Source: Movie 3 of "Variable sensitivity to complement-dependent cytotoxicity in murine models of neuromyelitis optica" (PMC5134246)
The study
Neuromyelitis optica is an autoimmune disease with antibodies against the astrocyte water channel aquaporin-4. Mouse models of it add human serum as a source of complement. The authors test what human complement (HC), with or without such an antibody, does to mouse brain cells in pure cultures, mixed cultures and brain slices.

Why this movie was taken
It shows a mixed culture of neurons, astrocytes and oligodendrocyte-lineage cells from newborn PLP-eGFP mouse cortex, given 5% HC without the antibody. IncuCyte imaging, 10x objective, single panel: phase contrast (grey) with two fluorescence overlays. Green is eGFP in oligodendrocyte progenitors (mostly two or three processes) and differentiated oligodendrocytes (complex processes). Red is DRAQ7, which labels nuclei of dead cells; a broad reddish tint at the sides is probably background. Neurons and astrocytes carry no label and were told apart by shape. Images were taken every 15 min; this file has 29 frames, with a printed clock from day 0, 0:00 to day 2, 19:00. Scale bar 300 µm; field 1.54 x 0.97 mm.

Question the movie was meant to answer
Do cells in the mixed culture die after HC is added, and if so which types and when?

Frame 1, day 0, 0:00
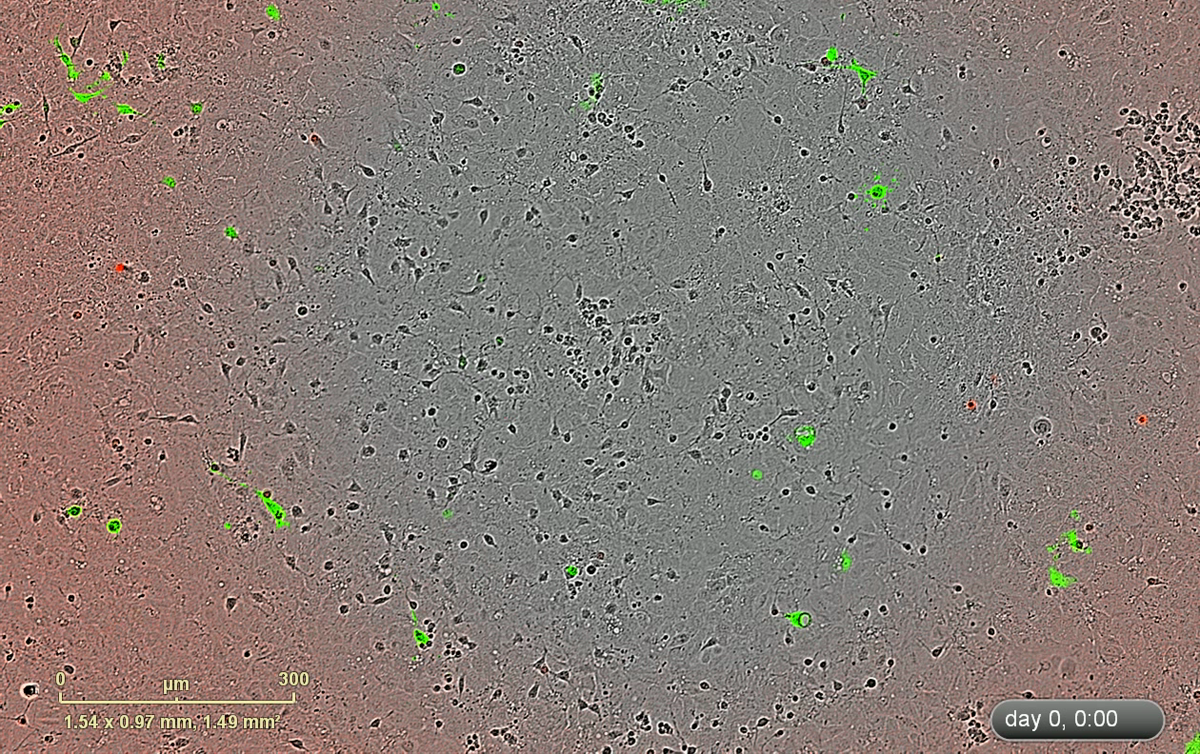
This is a miniature cortex in a dish: newborn mouse neurons growing on a flat sheet of astrocytes, with oligodendrocyte-lineage cells scattered among them. Astrocytes buffer potassium, clear glutamate and support the neurons; oligodendrocyte progenitors mature into myelin-forming cells. Complement is a cascade of serum proteins that, once C3 and C5 are cleaved on a membrane, can assemble the C5b-9 pore and lyse the cell. Host cells normally block this with surface regulators such as CD59, but in other work mouse regulators restrain human complement imperfectly, and human serum may carry antibodies that recognise mouse cells. The experiment asks whether HC alone, without the aquaporin-4 antibody, is enough to kill, and which cell type goes first.

At the start the culture is largely viable. DRAQ7, which enters only when the plasma membrane fails, marks just a handful of nuclei, probably ordinary culture losses. Many compact, phase-dark cells with tapering processes, most likely neurons, lie over the faint, spread astrocyte layer. About twenty eGFP cells are present; several bear a few processes, as progenitors do, while others are rounded or faint. Clumps of round cells without DRAQ7 could be aggregated neurons or loosely attached cells; shape alone cannot decide.

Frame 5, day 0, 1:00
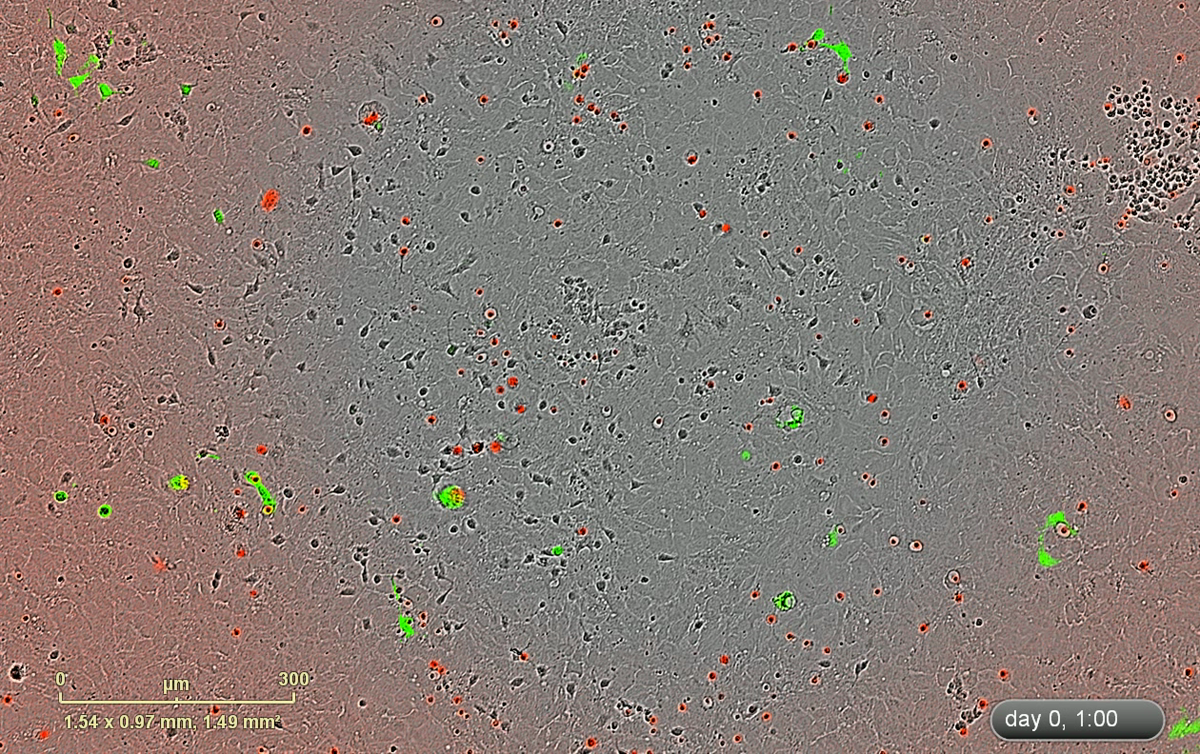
Within the first hour, cells lose membrane integrity across the culture, with no aquaporin-4 antibody added. DRAQ7-positive nuclei rise from a handful to roughly a hundred, starting by 15 minutes and increasing steadily, while phase-dark unstained bodies fall by about 30%. Most victims are small and compact, probably neurons, though unlabelled progenitors are possible. Nearly all nuclei newly stained at 15 minutes sit on bodies that were phase-dark and unstained before, and several become pale and swollen, so they are newly lysing, not old corpses slowly taking up dye. This speed and swelling fit water entry through C5b-9 pores better than apoptosis, but other serum toxicity or handling stress is not excluded here.

Oligodendrocyte-lineage cells respond unevenly. One branched cell rounds by 15 minutes with DRAQ7 showing in its soma; by 30 minutes the soma has gone, leaving eGFP fragments of its processes, so it probably lysed and its corpse detached. Two bodies with both eGFP and DRAQ7 have appeared where no eGFP cell stood, probably drifting corpses. Many eGFP cells persist. The astrocyte sheet stays essentially DRAQ7-negative, but its borders stand out more sharply, perhaps through retraction or loss of overlying processes.

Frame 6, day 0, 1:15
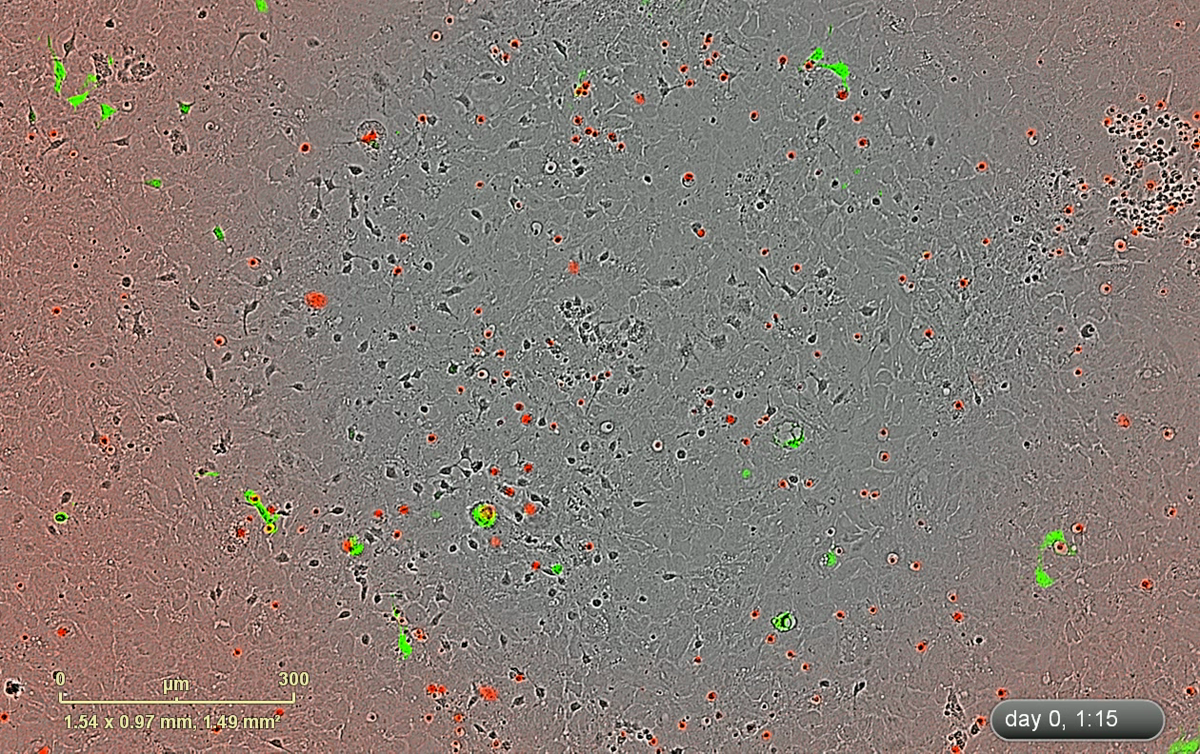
Membrane failure continues over these 15 minutes, but only modestly and still mainly among small, compact cells. The clearest gain is in the large clump of round cells, where the DRAQ7-stained share rises from roughly a seventh to a quarter, so at least part of it was viable until recently. Many neuron-like cells keep dark bodies and tapering processes and exclude the dye, so sensitivity varies, perhaps with differences in surface complement regulators or in cell maturity.

Several bodies carrying both eGFP and DRAQ7 shift relative to their neighbours, so they are probably loose dead cells or debris clusters, not attached oligodendrocyte-lineage cells dying in place. One elongated eGFP cell stays bright despite DRAQ7-positive nuclei on it. A lysed cell should leak its eGFP, so small dead cells may simply be lying on top.

Most attached eGFP cells persist, and the astrocyte sheet remains essentially DRAQ7-negative, with no clear loss.

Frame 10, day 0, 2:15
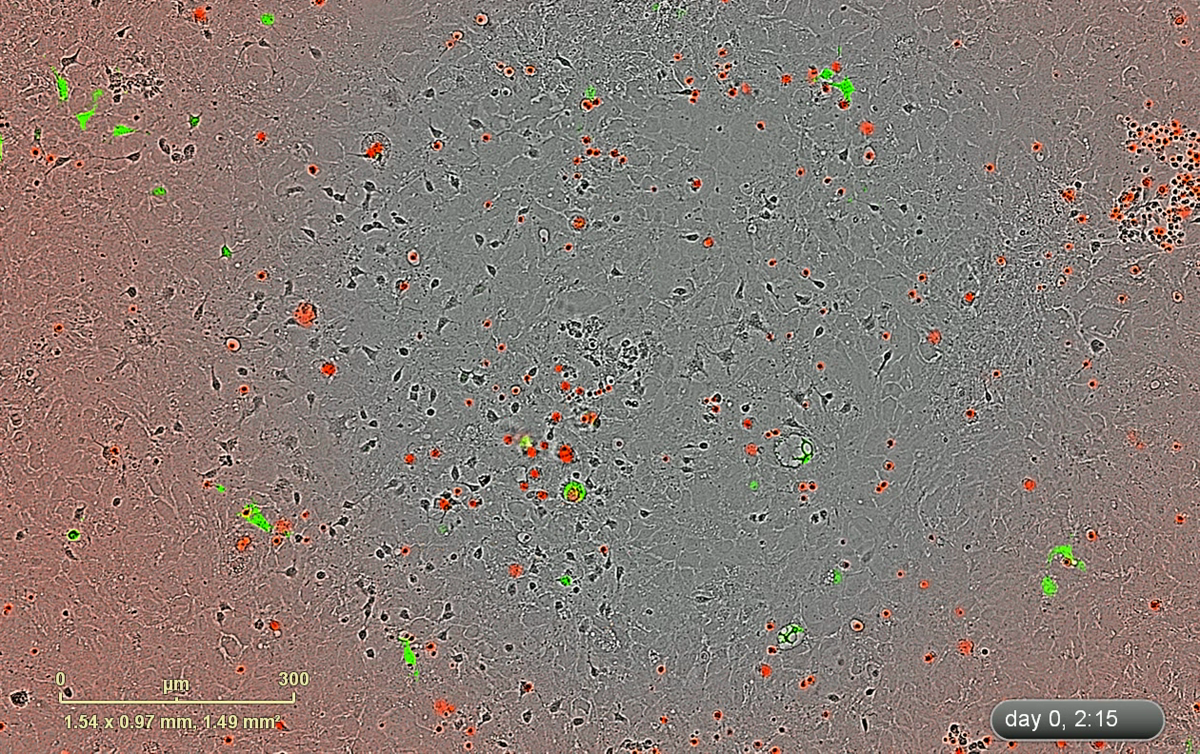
Membrane failure is now concentrated in the large clump of round cells, while the attached culture changes far less. DRAQ7 spreads stepwise through the clump over the hour, from scattered nuclei to much of the cluster. HC may reach packed cells late, or these cells may be weakly attached and already stressed; the compact nuclei alone do not show whether C5b-9 pores are responsible.

Elsewhere, the early burst has eased. The stained bodies now crowded among the central neurons include loose clusters that drift between frames, so local accumulation there overstates new killing. Most neighbouring neuron-like cells keep dark bodies and tapering processes and exclude DRAQ7, so they have survived the first two hours.

Most attached eGFP cells also persist. The elongated one stays bright while a stained nucleus at its lower end appears to separate from it, supporting the view that dead cells were lying on top. The astrocyte sheet remains continuous and essentially DRAQ7-negative.

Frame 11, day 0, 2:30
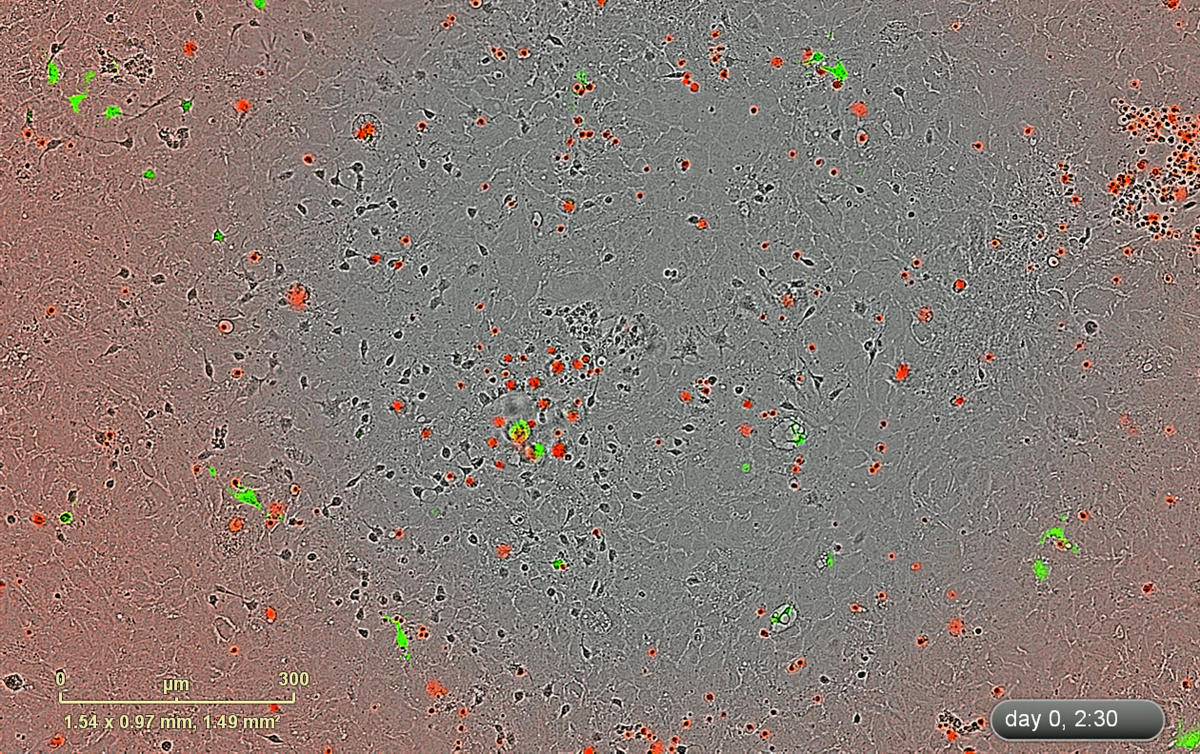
Membrane failure creeps on at the slow pace of the past hour, with no return of the first hour's burst. DRAQ7-positive nuclei outside the large clump rise from about 130 to 140, and the stained share of the clump goes from about half to nearly 60%. Attached neuron-like cells mostly keep their dark bodies and tapering processes and exclude DRAQ7, and the astrocyte sheet remains continuous. The surviving cells may be holding off C5b-9 with surface regulators or membrane repair, or complement activity may be waning, but these frames cannot separate those explanations.

Among the central neurons, a ring-like eGFP body containing DRAQ7 has moved relative to fixed neighbours and joined another mixed cluster. This is loose dead material regrouping, not an oligodendrocyte-lineage cell migrating or newly lysing.

Attached eGFP cells largely persist. On the elongated cell to the left, a stained nucleus has shifted to the cell's edge while eGFP stays bright, again consistent with a corpse resting on it. One small eGFP cell below the neurons now has a DRAQ7-positive nucleus beside it; because its eGFP remains, its own death is not established.

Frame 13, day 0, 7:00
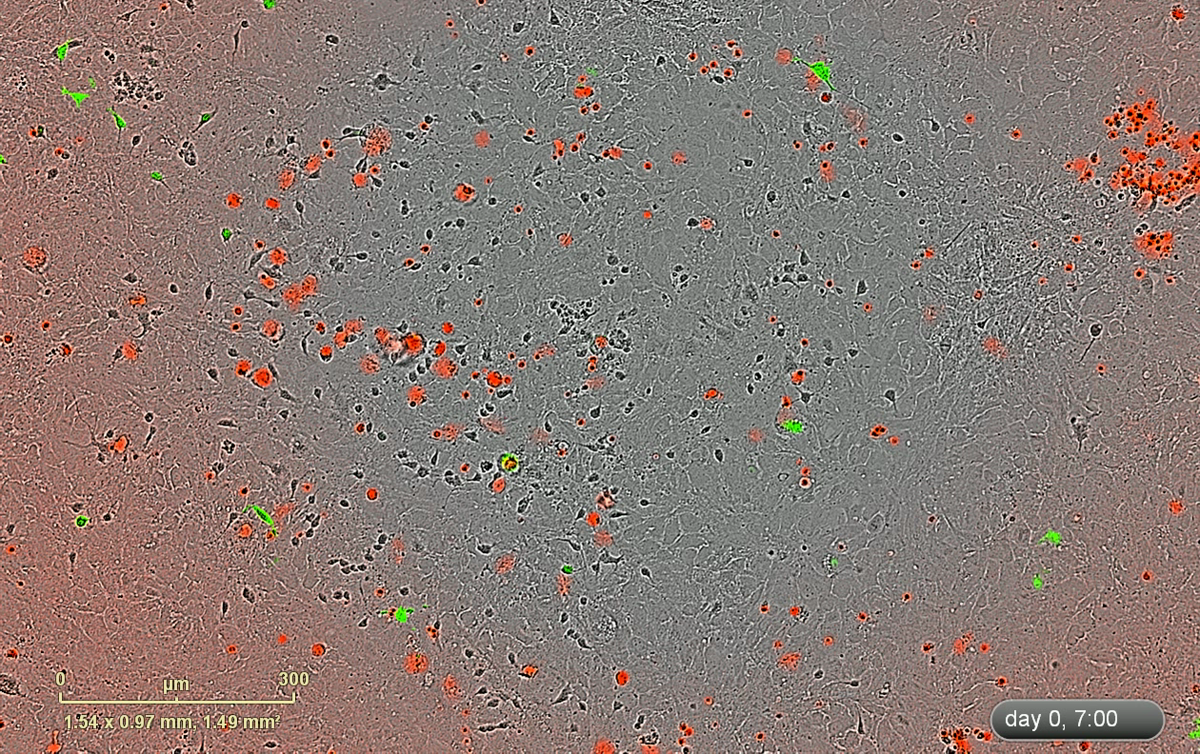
Killing among the attached cells stays slow over these 4.5 hours, while dead cells detach and aggregate. In the large clump of round cells about nine tenths of the cell area now carries DRAQ7, and the stain sits in the round bodies themselves, so nearly all have lost membrane integrity in place. Among the central neurons, the stained bodies have regrouped into larger, blurred clusters on the side away from that clump. These probably float above the culture, so they do not measure fresh killing. Many neuron-like cells there still have dark bodies and exclude DRAQ7.

Oligodendrocyte-lineage cells are shrinking and remodelling, and the area filled by eGFP falls by about a third. Some cells near the upper left have become more slender or extended processes, which suggests living progenitors. The elongated cell below the neurons has contracted to a compact body, possibly early injury or just retraction. An eGFP cell right of centre that had been stretched round a large vacuole, about 50 µm across with its rim, is now compact and still bright, so it may have recovered from swelling. A second ring-like eGFP body below it has gone, by detachment or lysis. The astrocyte sheet remains continuous, with no evident DRAQ7 uptake.

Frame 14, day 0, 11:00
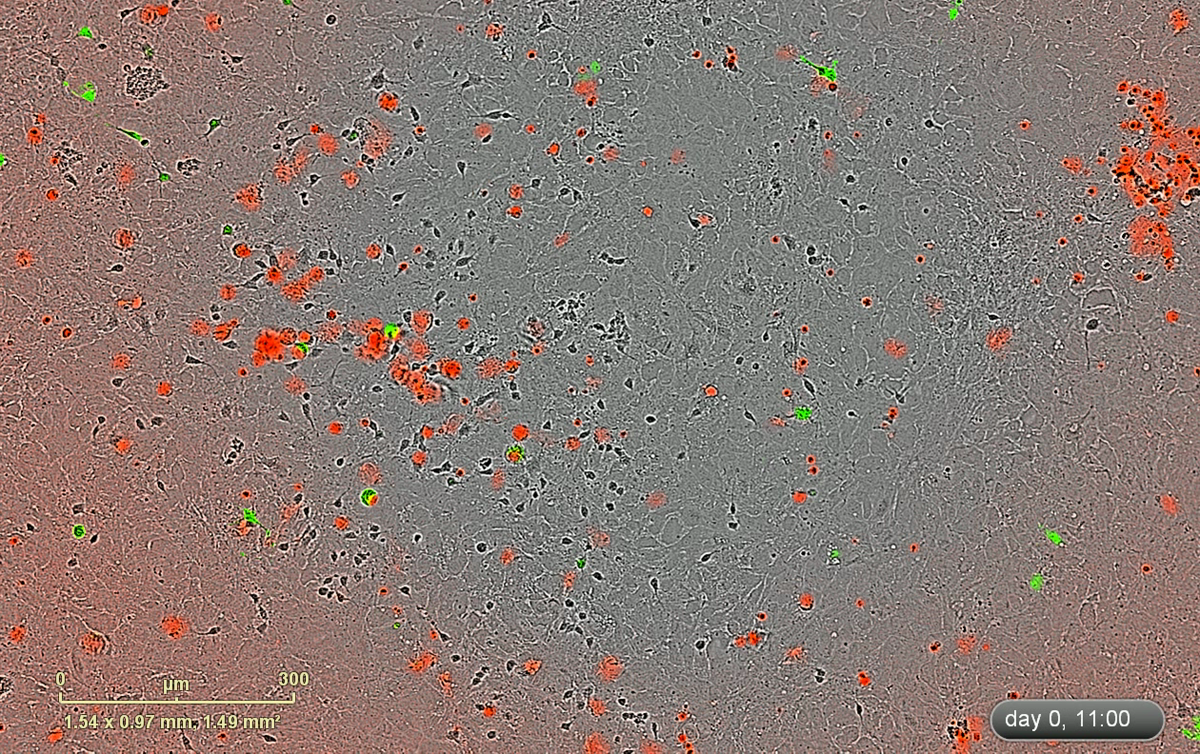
Oligodendrocyte-lineage cells are now splitting into survivors and casualties, while the neurons and astrocytes mostly hold. The compact eGFP body below the central neurons has almost gone, leaving only a small remnant, so lysis or detachment is more likely than harmless retraction. To its left, the formerly elongated eGFP cell has become a short, irregular body with faint specks beside it; no DRAQ7-positive nucleus clearly belongs to it, so reversible retraction and injury are both possible. By contrast, eGFP cells near the upper left, and one near the upper edge, keep or extend processes and have shifted slightly, as living progenitors do.

Among the neurons, the dead material has gathered into larger clusters, and three rounded bodies with both eGFP and DRAQ7 have appeared. They could be newly detached cells or drifting corpses; four hours between frames cannot tell. Many neuron-like cells still exclude DRAQ7 and keep processes, and the astrocyte sheet remains continuous, so there is no second broad wave of killing.

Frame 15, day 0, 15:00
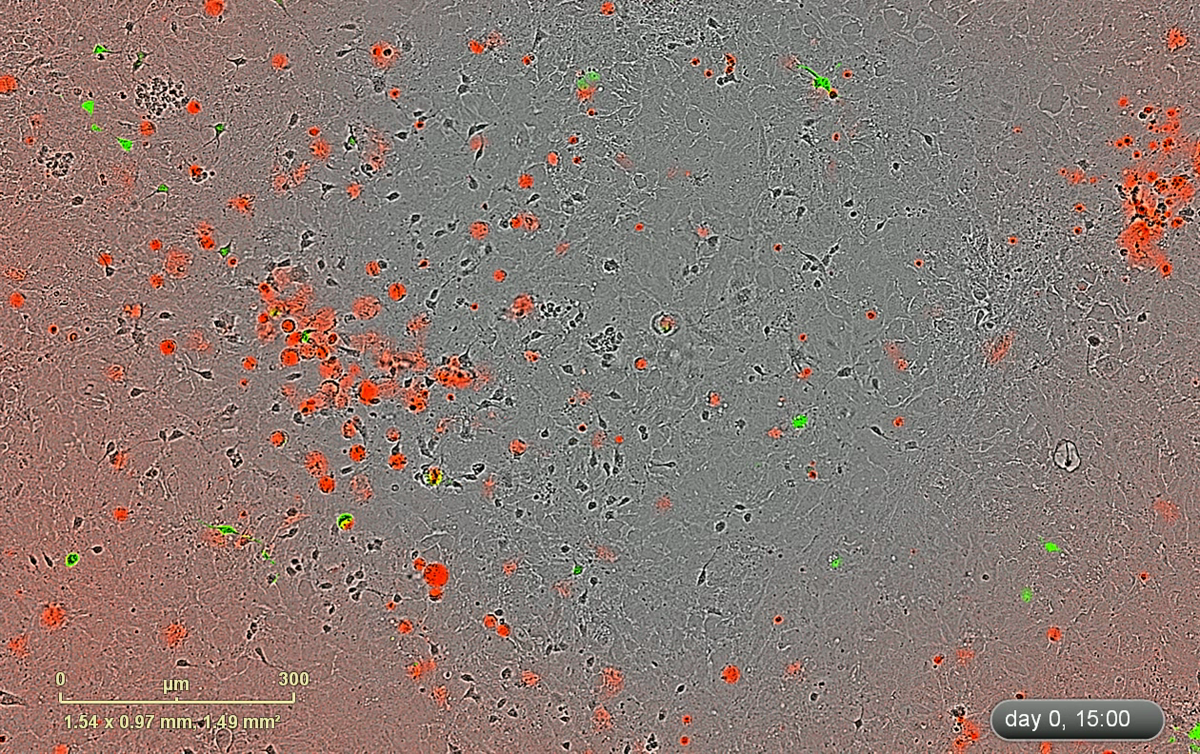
At 15 hours the surviving oligodendrocyte-lineage cells are still actively remodelling. The irregular eGFP cell to the lower left of the central neurons is slender again, with a thin process at each end, the far one beaded or perhaps belonging to a neighbouring cell. Regrowth needs an intact membrane and a working cytoskeleton, so its shortening was probably reversible retraction. Near the upper left, an elongated eGFP cell has instead become compact while staying bright, which may be the same kind of cycling.

The dead material continues to move. DRAQ7-positive bodies have merged into a broader aggregate over the central neurons, and stained bodies outside the right-hand clump now number about 160, slightly above the plateau of the previous hours; drift into view and a few late deaths would both do this. The large clump to the right has thinned, probably because corpses are detaching or degrading. Rounded bodies carrying both eGFP and DRAQ7 appear to have shifted, which favours loose corpses. Many neuron-like cells still exclude DRAQ7 and keep processes, and the astrocyte sheet stays continuous, so renewed widespread killing is not evident.

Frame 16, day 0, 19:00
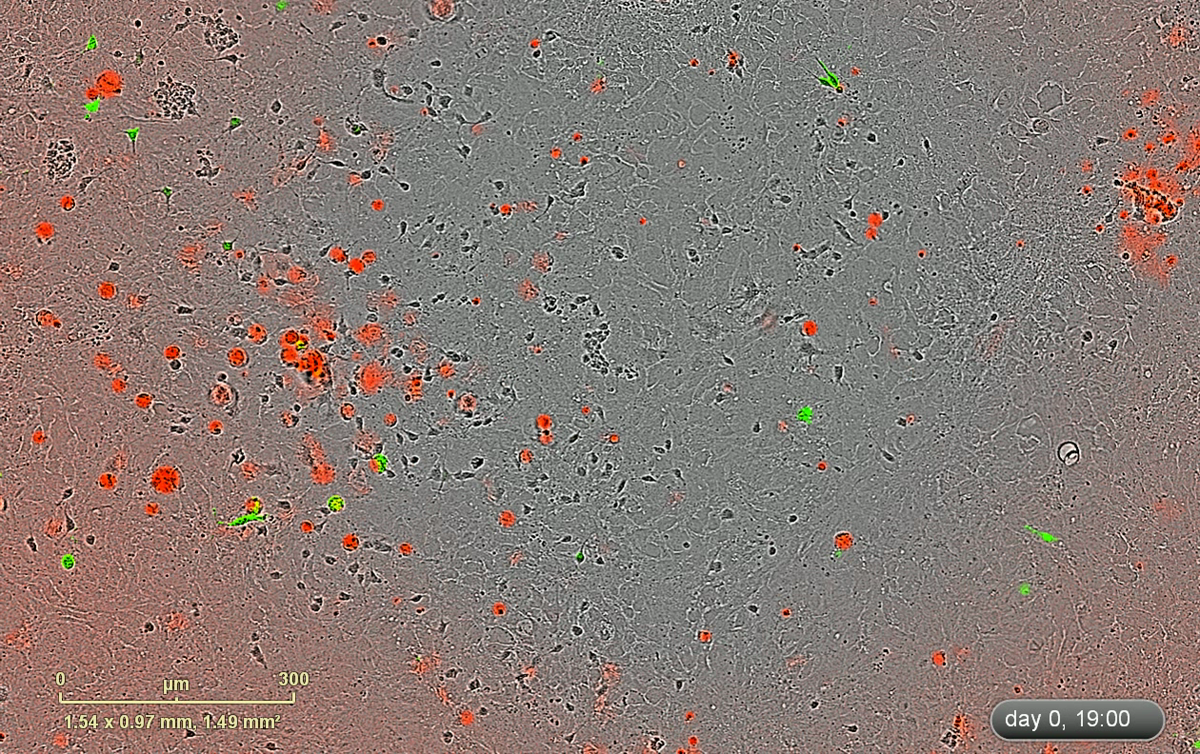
Dead material is being dispersed or cleared faster than new membrane failure adds to it. The DRAQ7-positive aggregate over the central neurons has broken into separate, rounded bodies, uncovering neuron-like cells that still exclude the dye and keep processes. Several of these bodies are granular and about 20–40 µm across, larger than a nucleus, and some carry both eGFP and DRAQ7. They may be aggregated debris, but microglia that have engulfed several corpses are also possible; no microglial marker is present to decide, and my earlier "loose corpses" may be too narrow.

Surviving oligodendrocyte-lineage cells remain active. The slender eGFP cell at lower left has become thicker, the compact one at far right has elongated, and those near the upper left and upper edge extend processes. A small eGFP cell right of centre now seems reduced to signal at the edge of a DRAQ7-positive body, so it may have died or been covered. The astrocyte sheet stays continuous.

